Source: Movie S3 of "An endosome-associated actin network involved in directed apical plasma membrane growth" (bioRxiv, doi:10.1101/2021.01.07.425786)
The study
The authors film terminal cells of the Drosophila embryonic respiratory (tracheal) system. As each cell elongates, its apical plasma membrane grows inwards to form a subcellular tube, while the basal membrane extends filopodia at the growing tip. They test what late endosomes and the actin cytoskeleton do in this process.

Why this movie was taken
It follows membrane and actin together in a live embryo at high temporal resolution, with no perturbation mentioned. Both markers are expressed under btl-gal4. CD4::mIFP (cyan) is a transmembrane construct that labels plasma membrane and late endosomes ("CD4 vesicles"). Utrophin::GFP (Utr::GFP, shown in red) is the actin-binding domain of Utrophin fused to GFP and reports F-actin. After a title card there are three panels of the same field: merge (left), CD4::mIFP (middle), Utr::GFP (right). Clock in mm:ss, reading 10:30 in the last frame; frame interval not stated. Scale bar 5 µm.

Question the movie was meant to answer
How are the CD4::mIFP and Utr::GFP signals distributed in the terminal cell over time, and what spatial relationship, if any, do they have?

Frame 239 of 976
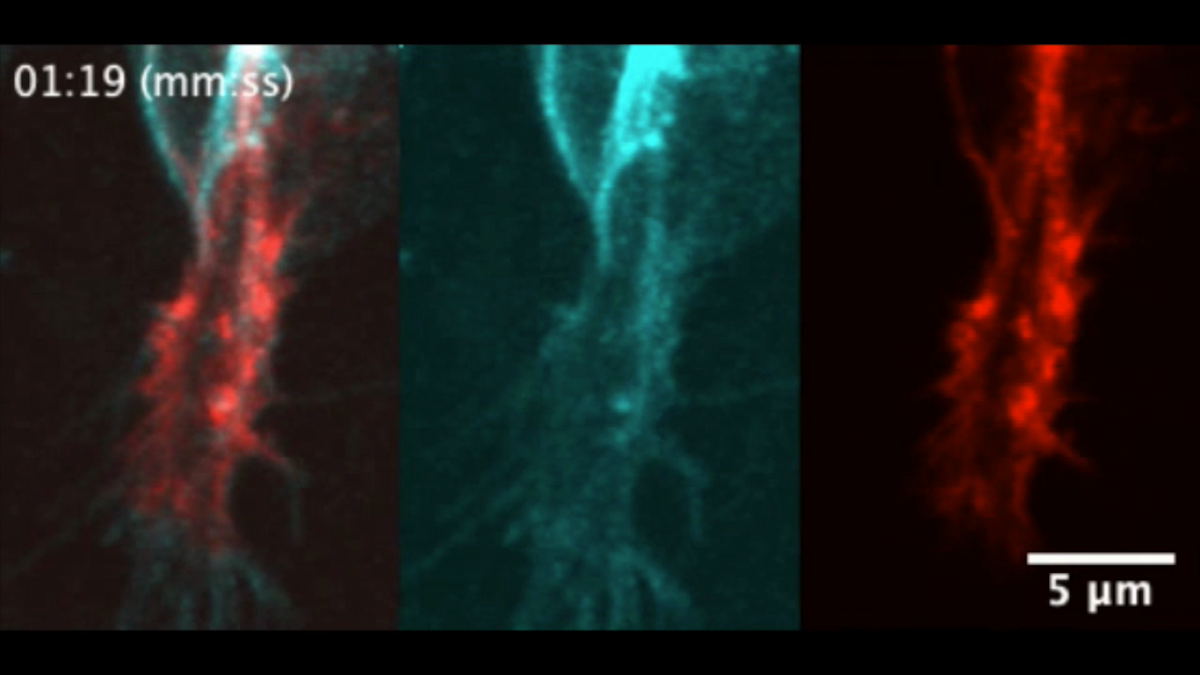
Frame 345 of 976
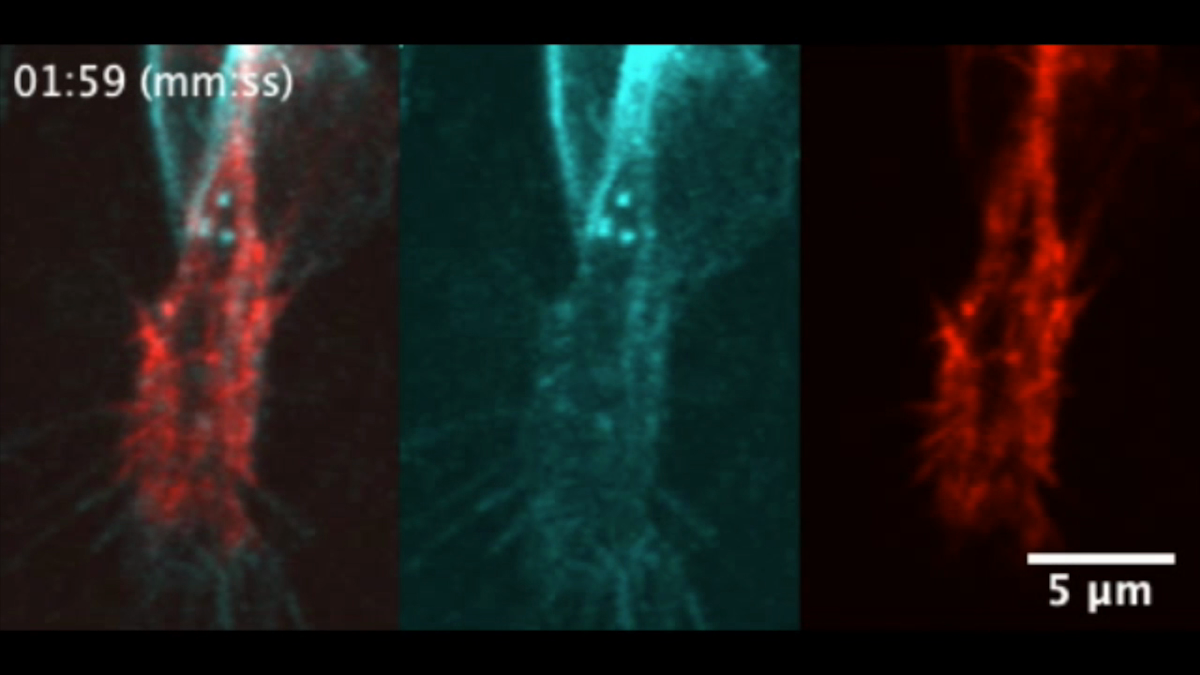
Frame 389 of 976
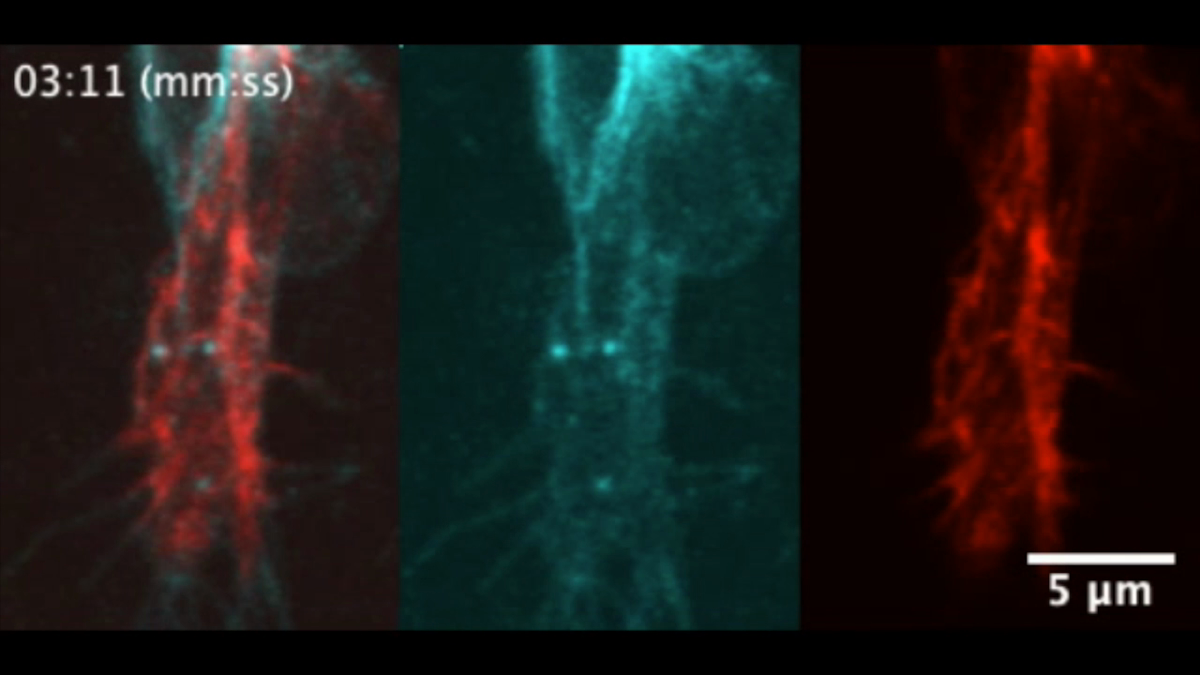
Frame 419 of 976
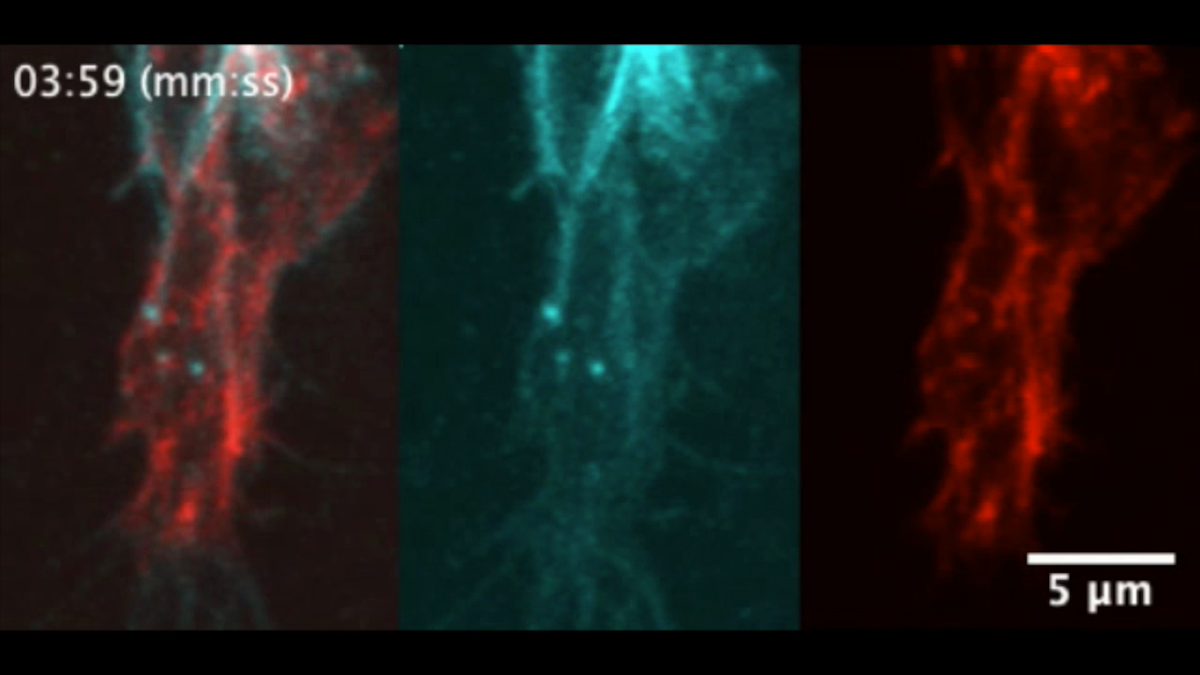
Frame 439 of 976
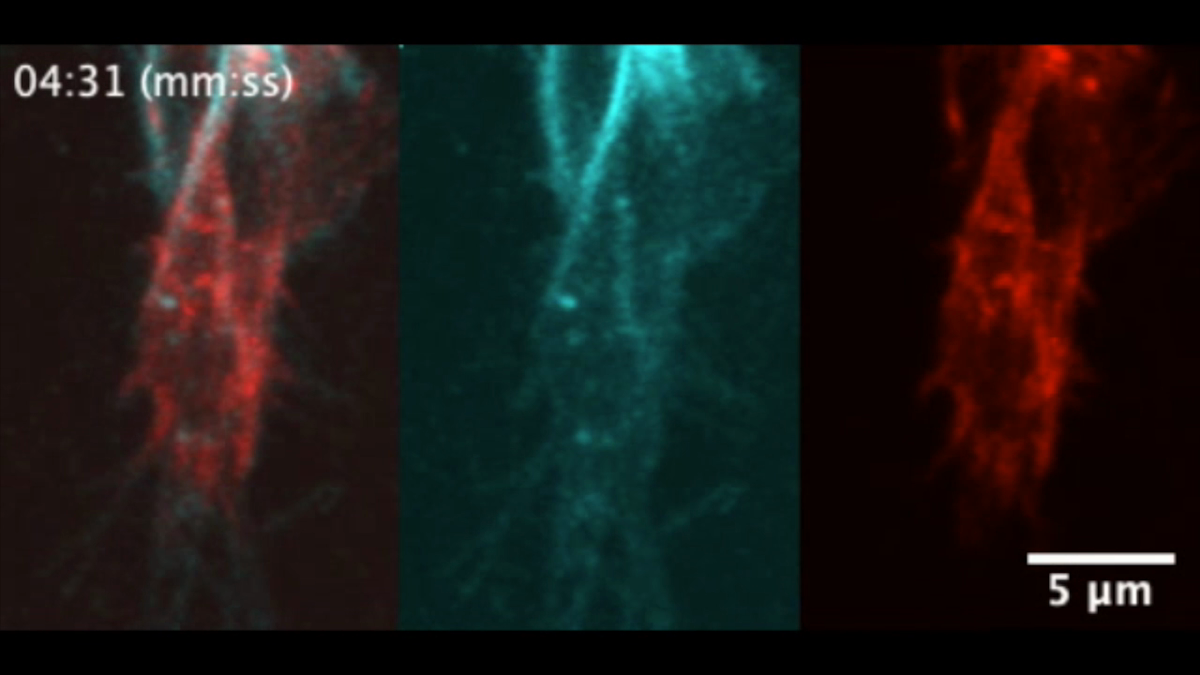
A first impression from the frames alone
Endosome candidates step off dense F-actin patches that stay behind. Frames: at 01:19, 02:39 and 10:22 a CD4 spot overlaps a bright Utrophin::GFP patch, and in the next image, about 8 s later, the spot is about 1 µm away while the patch remains. One departure is rearward (01:27) and two are tipward. Two patches then disperse within about 8 s; the 10:30 focus is brighter when the movie ends. At 05:19-05:35 a patch instead dissolves from a nearly still body. Inference: short actin bursts could push off or release an endosome without forming a travelling coat or comet tail. Against this, overlap across all tracked positions is no more than chance, and the 02:39 patch was there before the bright body arrived. What needs testing is whether departures follow actin peaks, rather than average overlap.

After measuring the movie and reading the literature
Actin bursts are not shown to release endosomes
In one growing fly airway cell, two of three reported departures of an endosome from a bright actin patch are clear, but over 123 tracked steps the size of an endosome's move did not depend overall on the actin beneath it, so a push or release by actin bursts is not shown, though a small effect is not excluded.

In the embryonic terminal tracheal cell, late endosomes marked by CD4::mIFP lie ahead of the growing subcellular tube within a changing actin network. The first reader saw three occasions when an endosome lay on a bright Utrophin::GFP patch and one image later was about 1 µm away, and asked whether short actin bursts push or release endosomes.

What could not be tested comes first. There is one cell, 8 s sampling, no depth information and no matching perturbation; the two other movies opened are unsuitable.

Two of three departures are clear. At 01:19 the body sits at the 99th percentile of local actin after nearly stopping, then appears 1.17 µm rearward, with similar brightness and nothing left behind. The patch fades over 16-24 s. At 10:22 a body moves 0.92 µm tipward, still onto raised actin, and the movie ends. The 02:39 case is ambiguous: two bodies overlap and the step is 0.66 or 1.13 µm, while two siblings off bright actin step about 0.8 and 0.9 µm in the same direction, as shared movement would give.

Over 13 tracks and 123 steps, step size is unrelated to actin at departure (rho -0.02) or to its preceding rise (0.11, p = 0.23). Medians from top-decile actin and elsewhere are 0.43 and 0.45 µm. Planting long steps in 30% of high-actin departures was detected three times in four. Nine of twelve long steps start away from bright actin.

Some measurements lean the other way. Long departures from top-decile actin that persists number 3, against about 1 when tracks are shifted in time (3% of shifts reach 3) or space (17%). With a 0.6 µm cut-off there is no excess. Two of those three were picked by eye and the third is probably a wrong link. Steps after actin peaks are 0.60 vs 0.45 µm (p = 0.054), or p = 0.19 without the named cases. The source's Fig S3C also shows that maximum projections understate Rab7-actin correlation, so a projected movie could hide a link.

The source paper already plots the best example: Fig 3D follows this endosome onto the patch and off it, described as dynamic association. Pausing at actin patches is known for dendritic lysosomes, and CD4 vesicles are known to move tipward faster than the tube grows.

The likeliest reading (about 70%) is that mobile endosomes cross and sometimes pause in patchy actin. Positions and steps are seen; the force that moves the bodies, and any causal role of actin, are untested. Burst-driven release is not supported in this cell, and a small effect is not excluded.

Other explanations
1. Actin patches as passive obstacles or tethers: a body pauses, then leaves (about 15%). For: 0.08 µm step on the patch in episode 1; described for dendritic lysosomes. Against: median steps from high actin are not clearly shorter (0.43 vs 0.45, n = 10).
2. A short actin burst pushes off or releases the endosome, the first reader's idea (about 10%). For: patch rises before episode 1 and brightens in episode 3; nominal excess over time-shifted tracks. Against: no overall relation; excess depends on the step cut-off and on cases picked by eye; one event is rearward, one shared by siblings, one unfollowed.
The remaining 5% is other causes.
Measurement limits that could act with any of these: 3. Projection overlap of objects at different depths, not excluded; the movie's projection type is not stated. 4. Wrong linking: unlikely in episodes 1 and 3, possible in episode 2, likely for the 1.64 µm link. 5. Channel timing within 8 s is not stated. 6. Drift or repeated frames: rejected.

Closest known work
Nearest opened: PMC6669925 (passages): lysosomes pause at F-actin patches in dendrites, tested against shifted masks and latrunculin. Same: late endocytic organelles meeting dense actin patches. Different: neurons, and pausing rather than expulsion. Left as new: only a possible actin peak before departure in a tracheal cell, not supported here.
PMC7429744 (passages): same cell and CD4::mIFP; 28 vesicles in 5 cells, net distal movement faster than tube growth; no relation to actin in the passages returned.
PMC8321675 (passages): F-actin restricts endolysosome movement in axon terminals.
PMC3098849 (passages): actin said to supply motile force for early endosome traffic; no patch-departure timing in the passages read.
Abstract openings only: PMC12302527, PMC9274145, PMC11245118; PMC6522504, WASH in the multicellular Drosophila airway.

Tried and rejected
Phase correlation for drift was pinned at zero and replaced by windowed correlation with a planted shift. A strict spot threshold lost the episode 3 track and was relaxed with a roundness filter. 27 settings of smoothing, window and threshold: nominal p<0.05 in a few at the 90th percentile, none at the 80th or 85th; not independent, no multiple-testing correction. Shifted tracks were run for four cut-offs; shifts overlap, so their fractions are descriptive. Tracks are automatic; the 1.64 µm link was inspected and looks wrong.

